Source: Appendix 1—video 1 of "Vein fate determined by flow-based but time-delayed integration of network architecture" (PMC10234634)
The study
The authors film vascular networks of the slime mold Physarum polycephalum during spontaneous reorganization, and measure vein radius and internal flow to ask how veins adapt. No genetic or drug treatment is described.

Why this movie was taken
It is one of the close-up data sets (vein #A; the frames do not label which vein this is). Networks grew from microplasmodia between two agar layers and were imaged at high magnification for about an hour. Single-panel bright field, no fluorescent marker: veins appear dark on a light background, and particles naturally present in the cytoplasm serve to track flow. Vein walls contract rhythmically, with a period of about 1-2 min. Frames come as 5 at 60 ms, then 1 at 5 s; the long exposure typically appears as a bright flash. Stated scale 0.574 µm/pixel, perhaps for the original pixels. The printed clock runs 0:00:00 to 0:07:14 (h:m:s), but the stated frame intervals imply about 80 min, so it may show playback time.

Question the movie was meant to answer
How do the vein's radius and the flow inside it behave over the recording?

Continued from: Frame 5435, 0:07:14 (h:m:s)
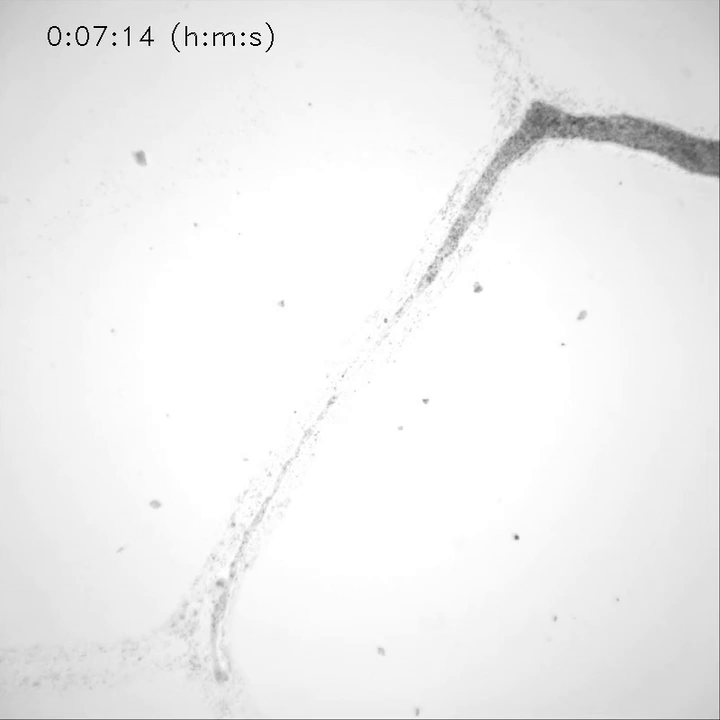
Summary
A *Physarum* plasmodium is one giant cell whose contractile actomyosin walls (ectoplasm) pump shared fluid cytoplasm (endoplasm) through veins. From other work, the pumping also distributes nutrients and signals, and tube diameter adapts slowly to flow (PMC3935870). Clock times here probably run about 11-fold faster than real time.

The vein pulsed throughout, about once every 40-50 s if the stated frame intervals hold, faster than the roughly 100 s typical elsewhere (PMC8782570). From 0:00:00 to about 0:02:18 its mean width dipped and recovered under this rhythm, between two open junctions. By 0:03:12 the upper side branch had lost its connection and was retracting, and the veins had all thinned. After a swell peaking near 0:03:44, both lower branches were thinner at 0:04:06 and the main vein's mean was about a quarter below its start, yet it still pumped strongly around 0:04:33. After a last, smaller swell it had thinned by 0:05:12 to roughly half its starting width, most near the lower junction. The lower left branch was dismantled by 0:06:07, and the main vein emptied from its lower end by 0:06:58, together with the lower right branch. At 0:07:14 only a dark upper taper, a broken thread and a small lower remnant persisted. Endoplasm was probably recycled into the surviving network.

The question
The movie answers this partly: clearly for radius, not at all for flow. Three behaviours are superimposed. Fast contractions swing the width by roughly 15-25% per cycle, nearly in step in all connected veins. The mean width also drifts over many minutes, with low points near 0:00:25, 0:03:08 and 0:04:25 and high points near 0:01:45, 0:03:44 and 0:04:53. Each low point is lower than the last, and each high point is too, least between the first two, so net decline sets in after about 0:03:44. Finally the vein collapses (0:06:07 to 0:07:14). The late paling without recovery shows that this is true loss, not one deep contraction. Flow speed and direction were never resolved, because the views examined lie several seconds apart, so wall shear and its timing relative to shrinkage remain unknown. Tracking particles through the full-rate frame bursts could supply them.

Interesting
1. The vein failed progressively, from the lower branches upward. The upper branch disconnected by 0:03:12. The lower branches fell to half their starting width first, at about 0:04:12 to 0:04:17, then the vein beside the lower junction, mid-length and the upper half in turn. Lost outlets may reduce flow and trigger a cascade. The order is fairly certain, the cause is not: a shared signal or a regional loss of cytoplasm could shrink all of them, and the lower right branch emptied with the vein rather than before it. Test: sever one branch and measure flow and radius in the vein it feeds, with distant cuts as controls.

2. A lobe swelled where the upper branch had been absorbed (by 0:03:48), shrank to a nub by 0:04:18, then swelled again near 0:04:55 and shrank once more. Both swellings came when the adjoining veins were at their widest, which favors a soft old junction yielding to pressure over an attempt at regrowth. Confidence is high for the timing, moderate for the mechanism. Test: image cortical actin there while varying internal pressure.

3. Granules lined the old margins at 0:07:14, while beads from the lower left branch, and later the lower remnant, moved along fine threads toward the surviving network. The vein may shed wall material yet reel in most of its last cytoplasm. Confidence is moderate for shed material, low for complete recovery. Test: stain slime, membranes and nuclei, then follow whether the remnant is resorbed.

